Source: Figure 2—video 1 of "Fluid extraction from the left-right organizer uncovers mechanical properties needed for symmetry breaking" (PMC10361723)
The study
The authors use a micropipette to remove fluid from the left-right organizer (Kupffer's vesicle, KV) of living zebrafish embryos at chosen somite stages (ss). They let the vesicle refill, follow fluid movement inside it, and later score the position of heart and liver in the same embryos.

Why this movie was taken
It is an example of a manipulated wild-type embryo, filmed at 6 ss; for the flow recordings, fluid was extracted at 5 ss. This embryo was later placed in the group with left heart and left liver. Imaging is processed high-speed bright-field, with no fluorescent marker; native particles in the KV serve as a proxy for fluid movement. Anterior is up, left is left. Single panel, image rotated on a black background. Coloured numbered lines with small squares are probably manual particle tracks (the paper used MTrackJ). Playback is 25 fps; the real frame interval of this file is not certain, and no clock or scale bar is visible.

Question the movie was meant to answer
How do particles move inside the KV after fluid extraction, in what direction and how fast, and does this differ between regions?

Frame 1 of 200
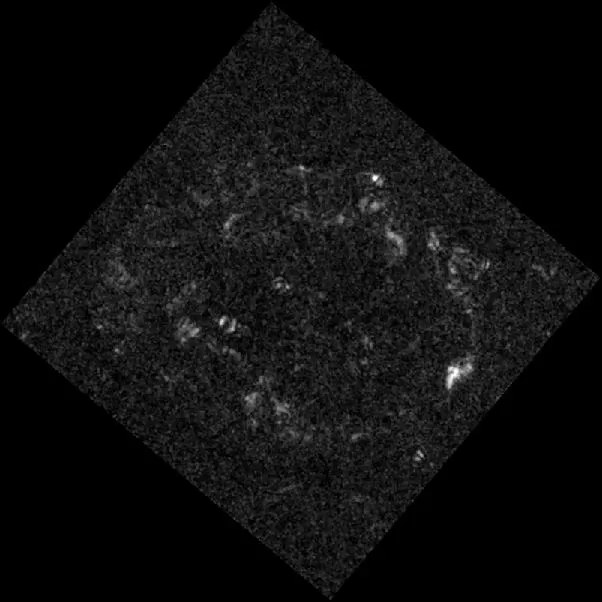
The Kupffer's vesicle is a fluid-filled sac at the tail end of the notochord, lined by epithelial cells that each extend one cilium into the lumen; most of these cilia are motile, and about a fifth are not [PMC4980428, PMC5608511]. Chloride secretion, largely through CFTR, draws in water and inflates it. From other work, the tilted cilia rotate and drive a mainly counter-clockwise flow in dorsal view. Cilia are usually denser at the anterior-dorsal wall, so flow there tends to be faster. Cells of the lining sense flow mechanically, chemically or both, probably through Pkd2-dependent calcium signals, and *dand5* falls on the left, freeing Nodal to act there.

This embryo lost its vesicle fluid at 5 ss. By 6 ss an open lumen is present again: a broad, dark, roughly round space ringed by patchy signal, which fits refilling, although its size cannot be compared with the volume before extraction. The processing seems to suppress static tissue, so the bright patches along the rim should be moving structures, either particles carried past the wall or beating cilia; one frame cannot separate these. A few compact spots inside the lumen, toward its left side, are candidate native particles. Direction and speed are not readable yet; the coming frames will test whether the remaining cilia drive directional flow, and whether it differs between regions.

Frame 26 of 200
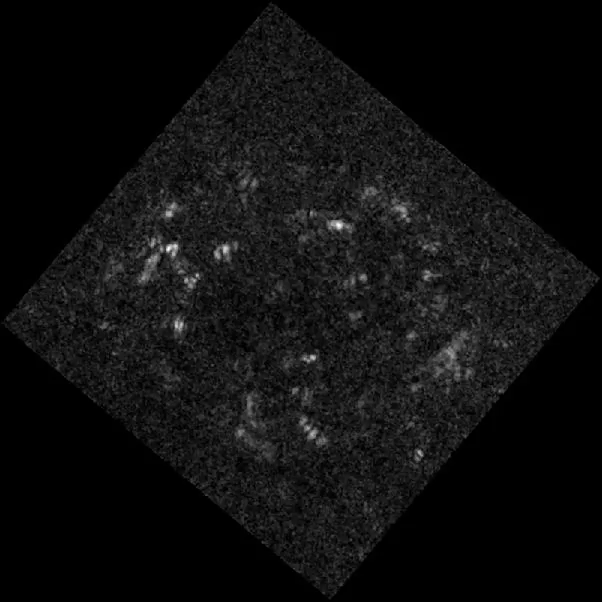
The refilled vesicle already carries a counter-clockwise circulation. Along the right wall an elongated bright body climbs anteriorly over successive frames, patches beneath the anterior wall shift left, and near the posterior wall and in the posterior lumen small spots step rightward. Local displacements point counter-clockwise almost everywhere around the ring, so much of the patchy rim signal is native particles being carried past the wall, and motile cilia are probably driving them. The recurring patch on the right-posterior wall changes shape because different bodies pass through it.

A few structures stay put instead. On the left wall, one compact spot fades and returns at nearly the same place, and a fainter upright streak flickers in place at the posterior-left. Both are expected of something anchored, perhaps a motile cilium beating on its cell, though the image rate is unlikely to resolve individual beats. Neither absolute speed nor an anterior–posterior difference can yet be judged.

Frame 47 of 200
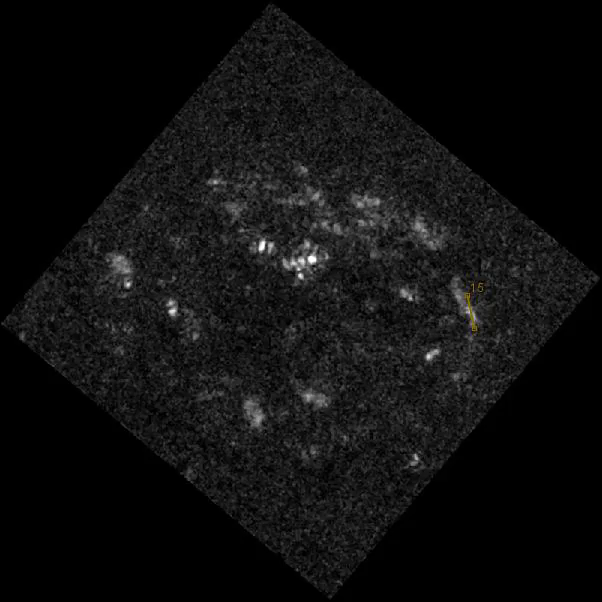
The refilled vesicle keeps up its counter-clockwise circulation, and single particles can now be followed along it. One bright particle sweeps along the right-posterior wall, climbs anteriorly beside the right wall and turns leftward at the anterior-right. A second moves rightward across the posterior lumen and curves anteriorly, while a grainy cluster drifts left beneath the anterior wall. The first segment of track 15 lies along the right wall, on the same path.

At this scale viscosity stops fluid almost at once without a drive, so motile cilia must be propelling it now, probably through tilted rotation as known from other work. Extraction therefore did not abolish directional flow here.

The anterior cluster moves more slowly than the right-wall particle, but it may lie farther from the cilia or at another depth, so this does not yet compare regions.

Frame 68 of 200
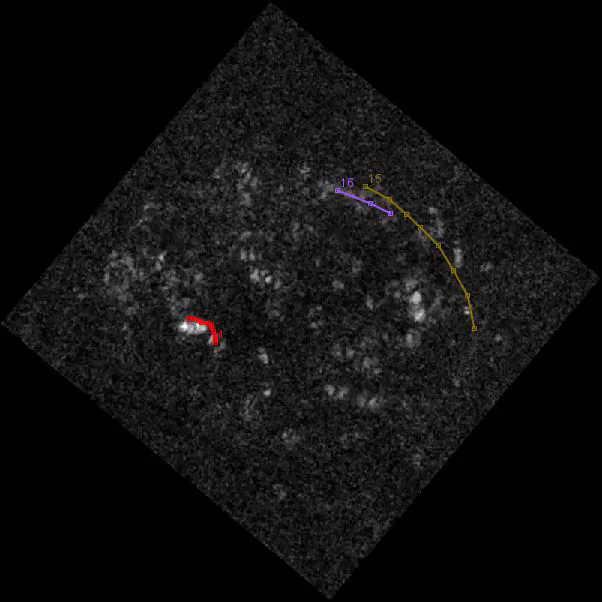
The beating cilia keep a counter-clockwise circulation going in the refilled vesicle, and its speed clearly differs with position. The particle of track 15 climbs the right wall and turns left beneath the anterior wall in about seven frames, covering some 7–8% of the vesicle's width per frame. Another, probably the elongated one seen earlier on the right-posterior side, follows nearly the same route and becomes track 16, covering a similar distance per frame. This repeated path points to a sustained flow.

Inside the left side, the particle of track 1 creeps rightward and then turns posteriorly, which still fits the circulation. It advances several times less per frame than the right-wall particles. Its track starts almost on the anchored, flickering spot of the left wall, so its first steps may partly follow that structure rather than the fluid. The grainy central cluster also drifts slowly, to the left and slightly posteriorly, before fading, probably by leaving focus.

A drag-dominated fluid should move fastest near its driving cilia. The central cluster lies further from the wall, so distance could explain the contrast; weaker ciliary drive on the left is possible but untested. Left-wall particles would help separate these.

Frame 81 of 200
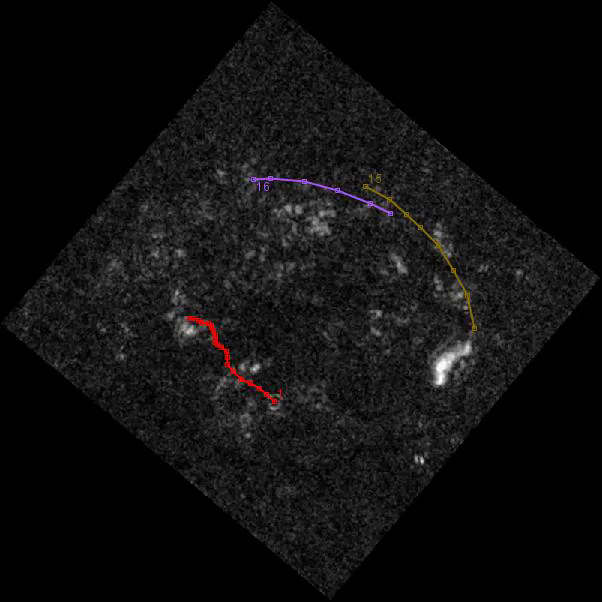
The ciliary drive now carries material through most of the circuit, still counter-clockwise, and fluid speed varies along it. Particle 16 continues left beneath the anterior wall, with a final step about half as long as those before it, and its track ends at the anterior-left. Slowing flow, a change of depth or manual tracking could explain that step.

On the left, particle 1 creeps at first, then roughly doubles its pace as it moves posteriorly and turns right. It may be entering faster fluid, perhaps nearer active cilia or at another depth, so its earlier slowness was local rather than a fixed property of the particle. Even so, it moves at only about a third of particle 16's pace.

A bright, elongated body sweeps along the right-posterior wall at the end, while another particle apparently climbs the track 15 route more slowly, so position alone may not set speed. A spot remains at the left wall after particle 1 leaves, consistent with an anchored, perhaps ciliary, structure.

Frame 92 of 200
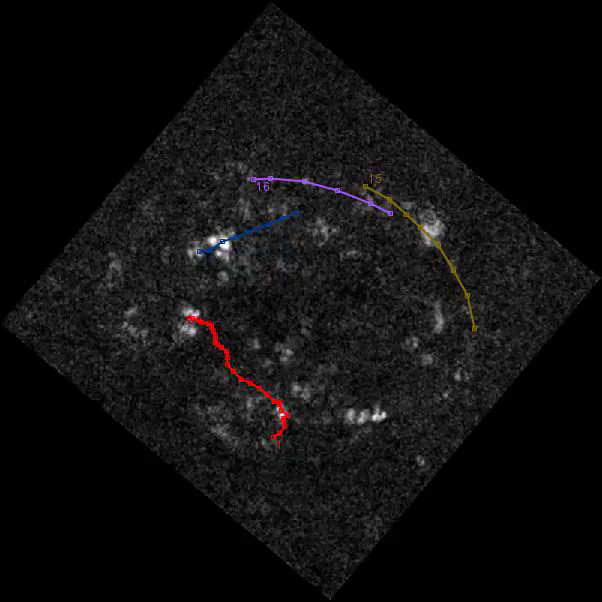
The ciliary drive keeps the counter-clockwise circulation going, and the flow now shows in the anterior-left stretch. Particle 11, part of a grainy cluster, travels left and posteriorly beneath the anterior wall, at roughly two-fifths of particle 16's earlier pace. It runs deeper in the lumen than particle 16, so distance from the driving cilia may explain this. Across the posterior lumen, a small chain of particles moves right, as the same circuit requires.

The elongated body from the right-posterior wall appears to climb the track 15 route at about half that particle's speed, dimming and breaking up on the way. Speed therefore varies even along one projected path, probably through differences in depth or particle size.

Particle 1 slows sharply, drifts posteriorly and finally bends left, against the nearby chain. It may have entered a weak local eddy or another depth, but it is dim and tracking error is possible. The left-wall spot stays in place, still consistent with an anchored structure.

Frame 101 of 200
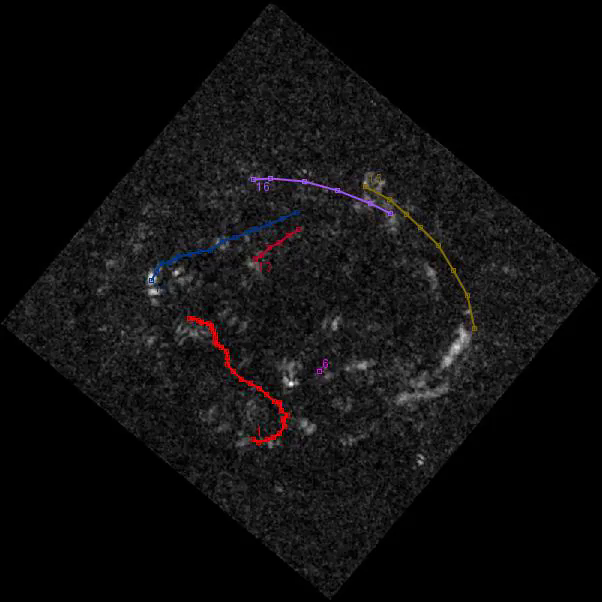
The cilia-driven circulation now appears around the left turn, where it slows. Particle 11, with its grainy cluster, finishes its leftward run and bends posteriorly beside the left wall, at roughly half to two-thirds of its earlier pace. Particle 13 starts just behind it, deeper in the lumen, and follows a nearly parallel path at similar speed, so this anterior-left flow is sustained rather than peculiar to one particle.

Across the posterior lumen, the small chain probably continues right, with bright streaks then running up the right-posterior wall. The body at the anterior-right rounds the bend far more slowly than particle 15 did, so even this wall does not impose one speed; depth or particle size probably matters.

Particle 1 keeps creeping left along the posterior side, against the main circuit. Its smooth hook makes random tracking error less likely and favours a local eddy or flow at another depth. Particle 6, just marked in the central-posterior lumen, may help test this.

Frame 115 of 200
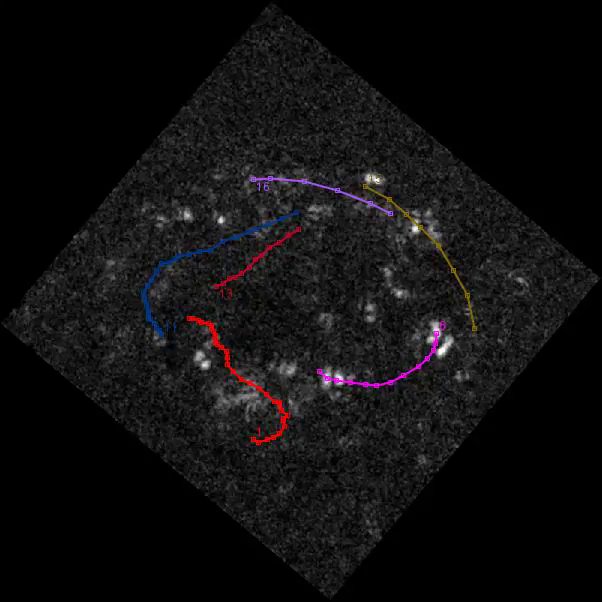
The cilia keep the counter-clockwise circulation turning, and it can now be followed along the left and posterior sides together. Particle 11 heads posteriorly beside the left wall, while particle 6 crosses the posterior lumen rightward, then curves anteriorly inside the right wall. Particle 6 covers roughly two to three times more distance per frame than particle 11, but less than half of particle 15's. Bright particles trail into the start of its path, so this posterior stream is sustained.

Particle 11 is slow although it runs near the wall, so distance from the wall alone no longer explains the slower left side. Weaker ciliary drive there is possible, but depth is unknown: a bright particle just outside track 15 also rounds the anterior-right bend slowly.

Particle 13 advances a little further left, then its track stops, probably as it loses focus. Particle 6 follows the main circuit, so particle 1's backward hook looks local, though particle 6 never entered that more posterior area.

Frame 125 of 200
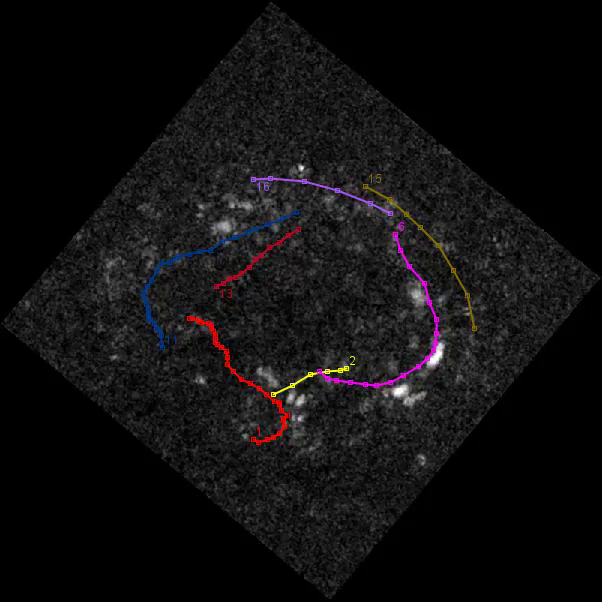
The cilia still drive the counter-clockwise circuit, and single particles now reveal that the flow changes along it. Particle 6 climbs anteriorly inside the right wall, bends left and reaches the anterior-right lumen. It covers roughly a third more distance per frame than it did along the posterior side, about two-thirds of particle 15's pace. Because the same particle speeds up, size cannot explain this change. Faster fluid anteriorly and to the right is likely, perhaps from stronger ciliary drive, though a shift in depth remains possible.

Particle 2 sets off rightward through the posterior lumen from near particle 1's path, then slows to about a third of its initial pace as it moves inward. That fits weaker flow away from driving cilia, or again a depth change, and its direction supports a local origin for particle 1's hook.

A bright body follows particle 6's posterior-to-right route, so that stream persists. Particle 11 creeps slightly further along the left before its track stops.

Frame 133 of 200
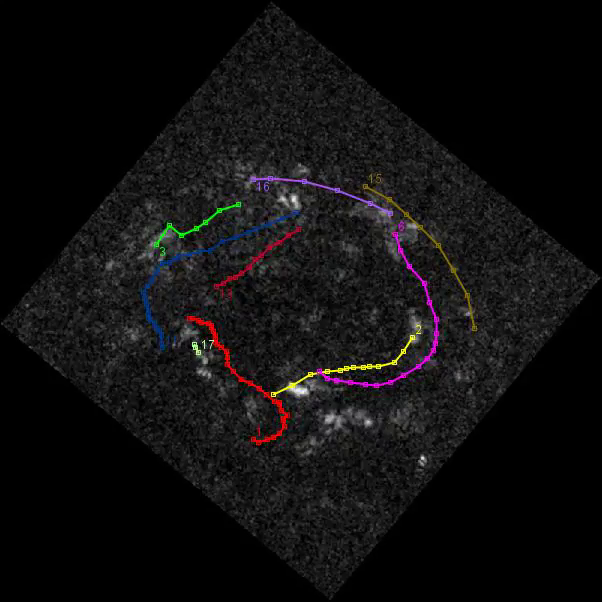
The cilia-driven flow remains counter-clockwise, and particle 2 now shows its strength changing along the circuit. It creeps rightward across the posterior lumen, then roughly doubles its pace as it bends anteriorly inside particle 6's path. As particle 6 also sped up on the right, faster fluid there looks likelier than a particle-size effect, though depth can still change along a path.

On the anterior-left, particle 3 moves left and posteriorly, closer to the wall than particle 11 and somewhat faster. That makes the slow left side patchy and supports a drop in speed away from the driving cilia. Its late anterior kink is probably tracking error in a diffuse cluster. Further back, inside the left wall, newly marked particle 17 creeps posteriorly at perhaps a quarter of particle 2's latest pace, so fluid is weak there now, as it was for particle 1.

Bright bodies still climb the right wall, so this stream persists.

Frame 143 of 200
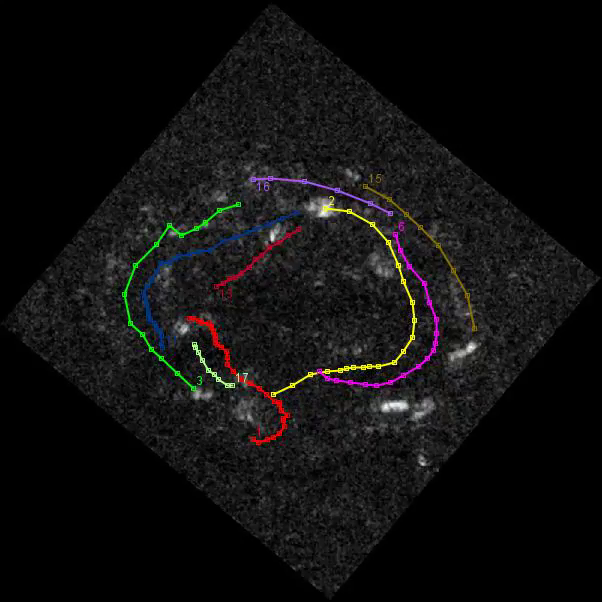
The cilia-driven flow stays counter-clockwise, and the fast stream now reaches both the anterior-right bend and part of the left wall. Particle 2 climbs inside the right wall and turns left beneath the anterior wall. Its steps lengthen to about three times its posterior creep, nearing particle 15's pace. Because the same particle accelerated, size cannot explain this; stronger anterior ciliary drive is likely, although it may also have changed depth.

Particle 3 rounds the left wall about as fast as particle 15, slows to roughly half that further posteriorly, then partly recovers as it heads right. Just inside it, particle 17 creeps in the same direction at perhaps a third to half its speed. This corrects my impression of a generally slow left side: fluid near that wall can move fast, as expected beside driving cilia, with slower fluid deeper in the lumen. Particle 3's diffuse image leaves some identity doubt.

Bright bodies keep passing right along the posterior side, while a spot at the right-posterior edge flickers in place, so it is probably anchored.

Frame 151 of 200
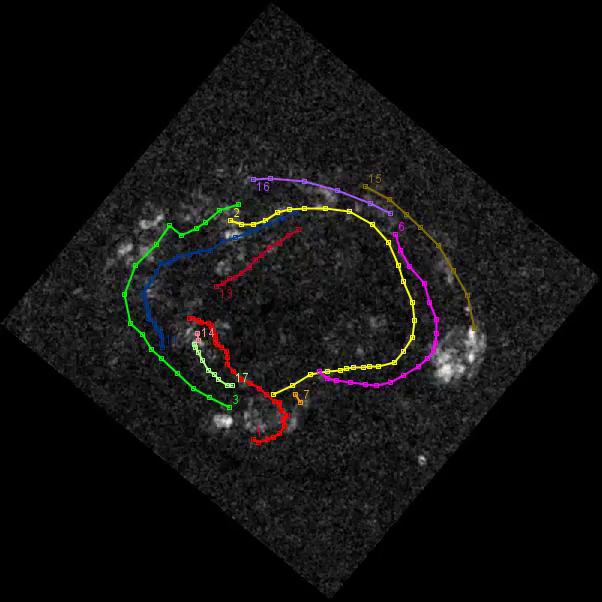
The cilia keep the counter-clockwise circulation running, and it weakens as it turns into the anterior-left lumen. Particle 2 continues left beneath the anterior wall, but its steps shrink to about half their earlier peak. Particle 16 also slowed near its end at the anterior-left, and untracked material just deeper than particle 2 drifts left more slowly still. A real drop in fluid speed there is therefore likelier than a tracking error, probably because ciliary drive falls off, though depth remains unknown.

Inside the left wall, newly marked particle 14 creeps posteriorly near particle 17's path, so that slow zone persists. Just inside particle 1's hook, particle 7 starts posteriorly and slightly right; one step cannot tell whether it will repeat the hook.

Along the right-posterior wall, a grainy cluster moves anteriorly at roughly a third of particle 15's pace, spreading along the wall and then looking more compact. Shear near the cilia could stretch it, but several particles entering focus could look the same.

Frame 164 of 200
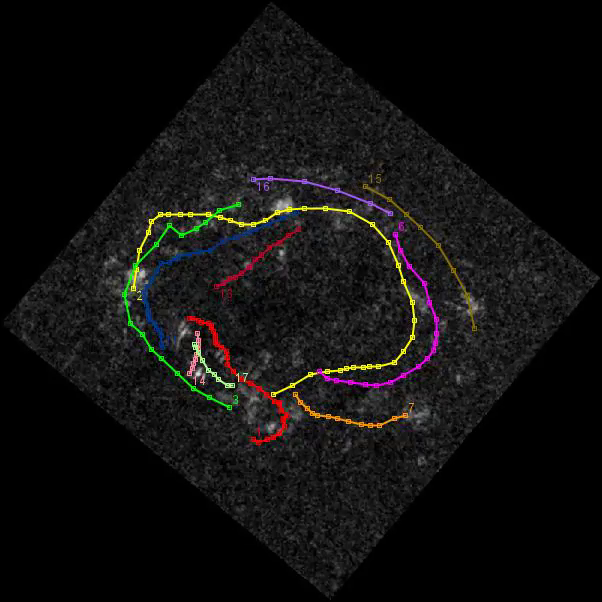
The cilia keep the counter-clockwise circulation going, and particle 2 has now nearly completed the circuit. It creeps left along the anterior-left side at less than half of particle 15's pace, then nearly doubles its step as it turns posteriorly along the left wall. Particle 3 also sped up there, so the fast left-wall stretch is probably a real feature of the flow, likely close to active cilia, rather than a flaw of one diffuse track. Particle 14, deeper in the lumen, creeps posteriorly at about a quarter of particle 2's latest pace, which fits drive falling off away from the cilia, though depth is unknown.

Particle 7 does not repeat particle 1's hook: it runs right across the posterior lumen at roughly two-fifths of particle 15's pace. The backward flow is therefore local, or at another depth. The flickering patch that the hook curls around has stayed in place since the first frames, so it is an anchored structure, perhaps a beating cilium, rather than a passing eddy; fluid could circle locally beside it.

The bright right-posterior cluster thins as material moves anteriorly, so it has probably dispersed or left focus.

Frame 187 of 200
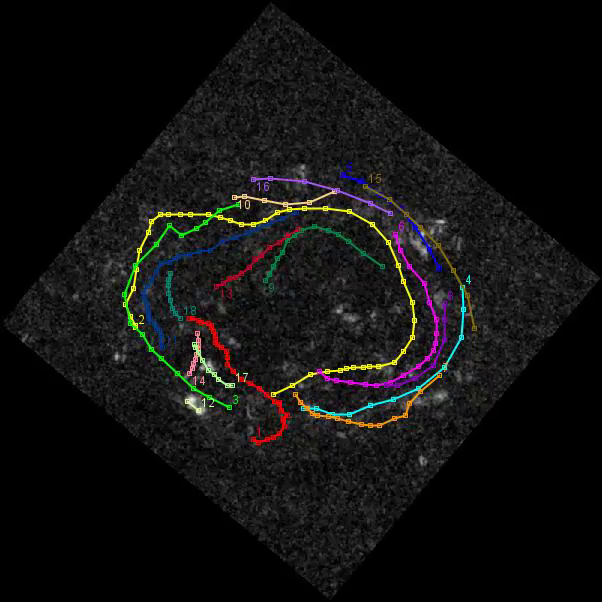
The cilia keep driving the counter-clockwise circuit, and particle 4 shows a single particle speeding up markedly. It crosses the posterior lumen rightward at about half of particle 15's pace, more than doubles its step into the right-posterior wall, matching or exceeding that pace, then slows somewhat as it climbs. Like particles 2 and 6, it cannot have changed size, so faster fluid near that wall is the likelier cause, though depth may shift. Particle 7 rounds the same bend and particle 8 follows, so this stream persists. At the anterior-right, particle 5 runs along the wall nearly as fast as particle 15 did, so the quick stretch there also recurs.

Beyond the anterior-right bend, the drive appears to fade toward the left. Particle 10 starts near particle 15's pace and shortens its steps to under half, as particles 16 and 2 did. Deeper in, particle 9 also turns left, then posteriorly, and slows to roughly half or less, closing a smaller inner loop. Inside the left wall, particle 18 creeps posteriorly at about a quarter to a third of particle 15's pace, so that slow zone remains. Together this suggests stronger ciliary drive on the right and anterior-right, with weaker flow in the interior.

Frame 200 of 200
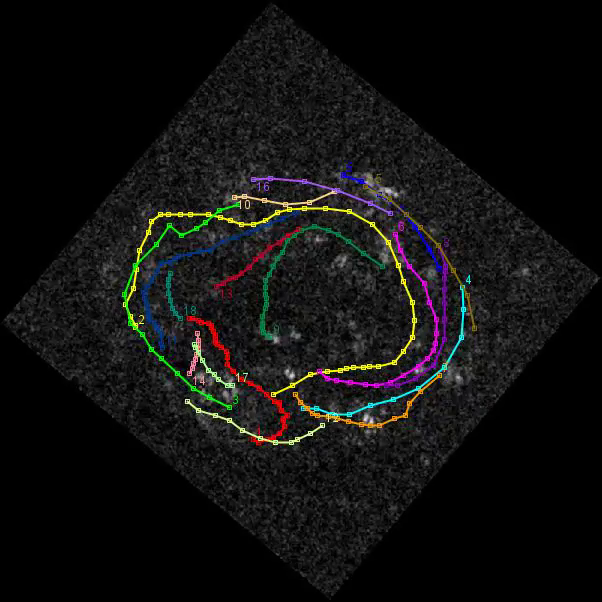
The cilia still drive a counter-clockwise circulation at the end of the movie, now including the posterior-left corner. Particle 12 rounds that corner at about 60% of particle 15's pace, slows briefly, then recovers as it heads right. It crosses the very stretch where particle 1 hooked backward, past the anchored patch that the hook curled around, so a fixed eddy filling that spot is unlikely; particle 1 more probably met a transient disturbance or flow at another depth, perhaps close to that patch.

Deep inside, particle 9 creeps posteriorly at roughly a sixth of particle 15's pace, then turns right, extending the slow inner loop. This fits drive fading away from the ciliated wall. Particle 8 climbs a little further on the right before its track stops, while bright material continues around the anterior-right bend.

The vesicle therefore has a sustained directional flow after extraction and refilling, generally fastest on the right and anterior-right, with a patchy left. Normal left heart and liver fit that, but one embryo cannot establish cause, the flow before extraction was not filmed, and absolute speeds remain unknown.

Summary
The Kupffer's vesicle works as a small pump and sensor: its epithelium secretes fluid into the lumen, motile cilia stir it, and, from other work, lining cells convert flow into left-right differences. Here an open lumen was present from frame 1, after extraction at 5 ss, but refilling itself was not filmed. Material already circulated counter-clockwise in the first 26 frames, and single particles could be followed up the right side and left beneath the anterior wall by frame 47. At this scale viscosity stops undriven fluid almost at once, so beating cilia were probably sustaining the flow. Particles 15 and 16 showed fast right and anterior flow by frames 68–81. By frame 115, slower leftward, posterior and rightward segments filled in the circuit. Particle 2 traced most of it by frame 164, accelerating on the right, slowing at the anterior-left and speeding up again along the left wall. Particle 9 followed a slow inner loop by frame 200. Directional flow therefore persisted throughout, with local differences in speed. Real time is uncertain, and every sixth frame of the file repeats the one before, so times are frame numbers.

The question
The movie answers this partly. Direction is clear: particles circulate counter-clockwise, shown by the tracks and by untracked material, with about 96% of local displacements around the ring pointing that way. Regional differences are well supported within this plane. Averaged over the movie, the signal moves about three times farther per step at the right-posterior and anterior-right than in the interior or on the left, although anchored structures on the left lower that average and some particles ran fast along the left wall (frames 143 and 164). Particles 2, 4 and 6 each changed speed along their paths, so particle size alone cannot explain this. In the study's example embryo with abnormal situs (Figure 2—video 2), the same comparison finds no shared direction (54% counter-clockwise), but that is one embryo. Absolute speed cannot be given without a scale or reliable frame interval. Depth is unknown, sampling is uneven, and there is no unmanipulated control, so the effect of extraction on speed remains untested.

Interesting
1. Particle 3, and later particle 2, moved fast along the left wall, while 14, 17 and 18 crept just inside. Lining cells there may feel strong local shear despite slow neighbouring fluid. Confidence is moderate, because depth could differ and an anchored flickering structure lies close to the starts of 14 and 17. Three-dimensional tracking with labelled cilia and calcium imaging would test it.

2. Particle 1 hooked backward by frame 101 around a patch that flickers in place through the whole movie, yet particle 12 later crossed that area along the main circuit. This suggests local circulation beside an anchored, perhaps ciliary, structure, a transient disturbance or a layer at another depth, which could mix signals locally. Confidence is low to moderate. Fast volumetric imaging of injected beads with labelled cilia, with and without extraction, would distinguish these.

3. Bright bodies and clusters on the right-posterior side changed shape, thinned or apparently broke up (frames 81–92 and 151–164). They may be loose aggregates sheared near the cilia, or debris from the procedure, but loss of focus is also possible. Confidence is low. Membrane labelling and comparison with unpunctured embryos would help.

